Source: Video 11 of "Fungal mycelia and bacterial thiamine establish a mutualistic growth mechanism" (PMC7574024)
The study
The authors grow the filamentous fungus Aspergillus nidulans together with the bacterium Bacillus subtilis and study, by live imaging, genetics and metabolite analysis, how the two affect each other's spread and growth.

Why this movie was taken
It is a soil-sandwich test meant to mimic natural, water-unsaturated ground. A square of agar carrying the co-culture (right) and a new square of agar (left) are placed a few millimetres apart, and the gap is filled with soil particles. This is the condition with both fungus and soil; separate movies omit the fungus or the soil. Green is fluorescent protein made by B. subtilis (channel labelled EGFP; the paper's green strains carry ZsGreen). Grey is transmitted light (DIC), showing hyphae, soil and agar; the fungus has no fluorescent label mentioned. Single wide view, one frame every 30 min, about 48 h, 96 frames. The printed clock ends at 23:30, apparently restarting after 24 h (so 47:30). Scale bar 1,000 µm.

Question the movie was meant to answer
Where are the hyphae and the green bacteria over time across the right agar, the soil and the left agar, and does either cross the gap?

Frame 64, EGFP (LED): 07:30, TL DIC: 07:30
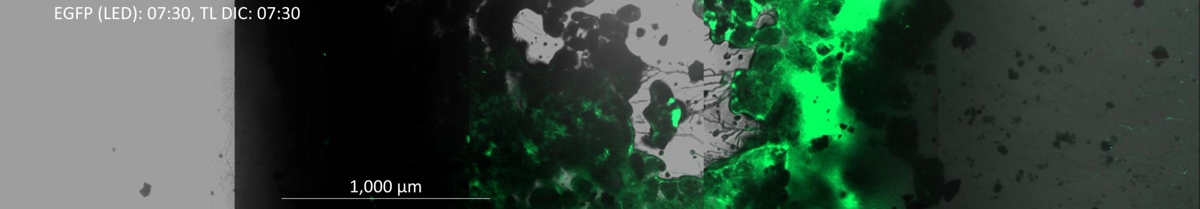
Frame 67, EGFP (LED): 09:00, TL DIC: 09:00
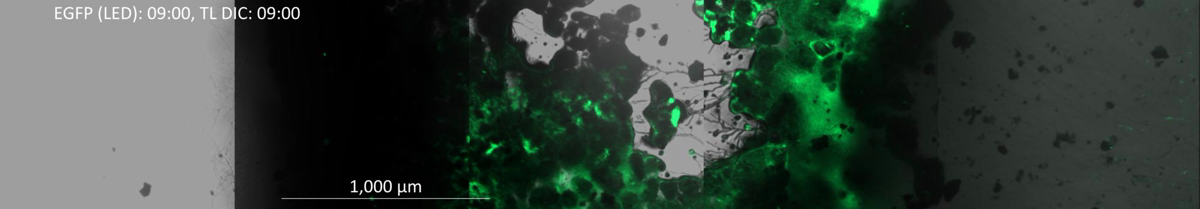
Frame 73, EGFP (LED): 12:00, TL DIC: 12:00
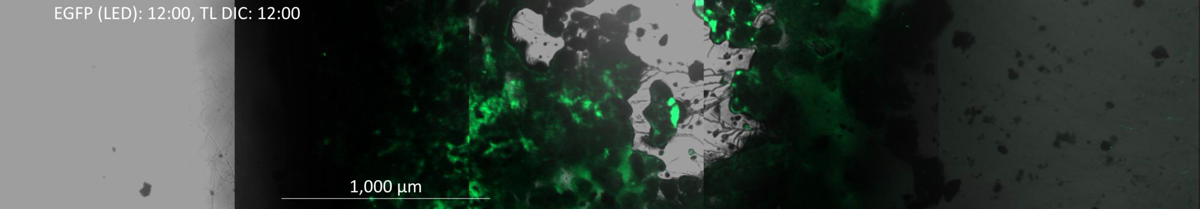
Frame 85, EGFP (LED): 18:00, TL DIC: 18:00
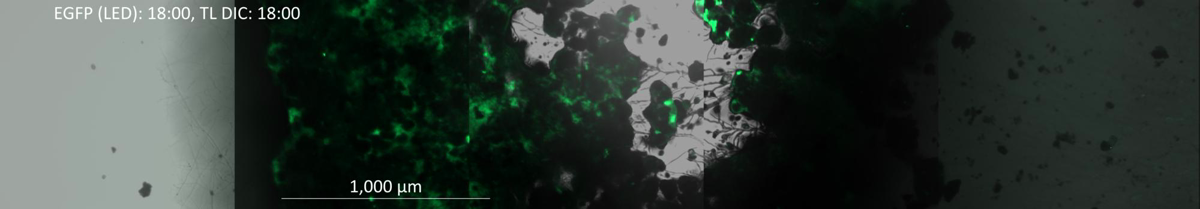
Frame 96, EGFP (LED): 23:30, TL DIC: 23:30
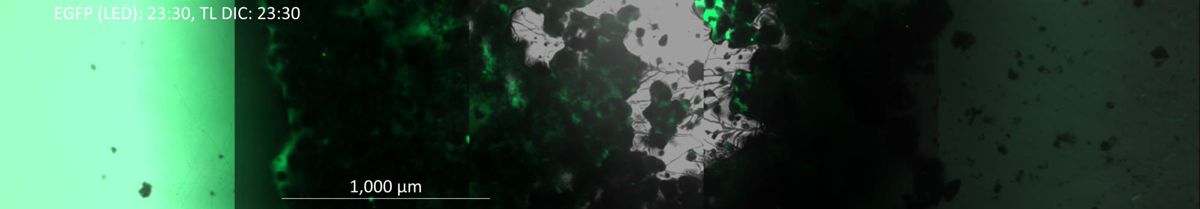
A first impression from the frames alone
A late diffuse fluorescence rises over both agar blocks while the soil between them fades. The glow over the new agar accelerates to near saturation without resolved cells or a front, and a weaker one rises over the original agar. Near-soil signal is by then almost gone, so scatter from it cannot explain the rise. In the new-agar field it is stronger away from the soil, and at about 42 h it looks brightest near the middle of each agar image tile, as an unfocused uniform source under uneven illumination would. Candidates are bacteria swimming in a liquid layer under or around the agar, entry from outside the field, protein released by lysis, or a fluorescent metabolite. The fungus-free run has a weaker version, so a non-fungal source remains possible.

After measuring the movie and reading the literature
Late green glow over the fresh agar
In the last seven hours of one recording the fresh agar fills with an unfocused, speeding-up green glow, most simply because bacteria that reached it are multiplying out of focus, although no cell is seen in the glow and a control without the fungus glows weakly too.

What cannot be settled comes first. No focus series, uninoculated slab, non-fluorescent strain or plating exists here, so what makes the light is inferred. There is one movie of the full condition.

The glow itself is real. Green over the new agar is absent until about 40 h and then climbs to the last frame. Because the green display clips from frame 94, I followed blue minus red. All 9 columns across 1.1 mm accelerate together. Exponential growth is not proven: the apparent doubling is 1.45 h with no background offset but 1.94 h with a free one, and a quadratic fits better in 6 of 9 columns. These values are plausible for bacterial growth but do not identify it.

One part of the original description fails. The glow is not stronger away from the soil: the soil side is brighter in 13 of 14 frames, strongly at first and barely at the end, and the exception is compression-sensitive. The opposite impression is display clipping. The dome in each tile is genuine. The original agar brightens only by about ten grey levels.

Common artefacts fit poorly. Soil tiles are flat or falling meanwhile. Two of two soil grains block about half or more of the green, arguing against simple flare; green does not follow transmitted light across the hyphal zone, arguing against leakage.

The simplest reading is bacteria multiplying out of focus. Green appears at the agar's soil edge shortly beforehand, and the paper's close-ups show a colony and moving cells there at 48 h. Yet those views are at the margin, and no cell is resolved in the main glow.

Two loose ends remain. The glow reaches the far edge within about an hour, while the visible mycelium advances about 25 µm/h. Swimming in liquid could explain this, but so could spread light, or hyphae hidden because transmitted light is clipped in 99.6% of that area. Second, the fungus-free run gains a weak left glow from about 42 h, spreading inwards from the outer edge with nothing in the middle soil. It is faint in Fig S8B and undiscussed. It may be background or cells arriving another way. The soil-free run is a weak test.

The paper plots the late signal in Fig 5A and S8A and describes migration to the left agar. Crossing a gap and multiplying beyond it is known elsewhere, as is movement in liquid films. The finding is largely ordinary. Its value is a caution: the whole-agar glow should not be equated with migration along hyphae, and the control deserves a second look.

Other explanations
1. Bacteria entering from outside the frame or under the slab, about 20%. For: in the fungus-free run the left glow spreads inwards from the outer edge (25 at x 0-40, 7 at 160, 0 at 240 and in the middle soil). Against in Video 11: first onset is soil-side.
2. Lysis-released protein or fluorescent metabolite, about 10%. For: diffuse; soil signal falls; exponential growth not proven. Against: near-equal timing across 1.1 mm with almost no lasting gradient. A product made only by the fungus would not explain the fungus-free glow.
3. Scatter or flare from soil bacteria, about 2%. Against: left soil halves while glow reaches 138; 2 of 2 soil grains keep only 35% and 56% of surrounding green.
4. Leak of transmitted light, about 1%. For: those 2 grains dim green and transmitted light alike (0.35 versus 0.39; 0.56 versus 0.58). Against: from x=140 to 200 transmitted light falls 155 to 85, green only 85 to 78; no hyphal texture in green (though colour compression weakens this test).
5. Lamp, gain or display change, about 2%. Against: soil tiles flat or falling in the same frames.
6. Agar ageing or autofluorescence: not excluded for the weak glows (original agar, control); no uninoculated movie exists.

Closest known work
Nearest: PMC7574024 (source, opened) plots this same glow and reads the migration as reaching the left agar. Left as new: only the time course, the small soil-side lag and the unmentioned weak control glow.
PMC9039081 (opened passages): GFP Pseudomonas putida crosses a 5 mm air gap on Pythium to a new agar patch and multiplies (about 5×10^8 CFU by day 3), best near hyphae. Same: crossing then growth. Differs: organisms, E. coli and phage present, CFU counts rather than time-lapse glow.
PMC13637486 (opened passages): bacteria occupy liquid patches along hyphae; pulsing films move them rapidly; none enter without hyphae. Differs: microfluidic device, no agar glow.
PMC9476585 (opened passages): motile cells cross purely abiotic liquid films. Differs: printed device, no fungus.
PMC7798453, PMC12718235: search entries only, not opened.

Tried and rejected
Claiming strict exponential growth with a 1.45 h doubling: dropped, since a free offset gives 1.94 h and a quadratic fits better in 6 of 9 columns. Claiming the glow leads the hyphae by 0.8 mm: narrowed, because transmitted light there is clipped in 99.6% of pixels at frame 83, so pale hyphae could be invisible. Reading late brightness from clipped green: replaced by blue minus red. Hyphal texture in the glow: none above compression noise. Right-agar tile as flat field: too coarse, so mirror-image columns were used, assuming a symmetric field. Doubling time of the fungus-free glow (2.9 h): unreliable, display steps of 7-25. Intensities are not compared between movies. A check was empty.

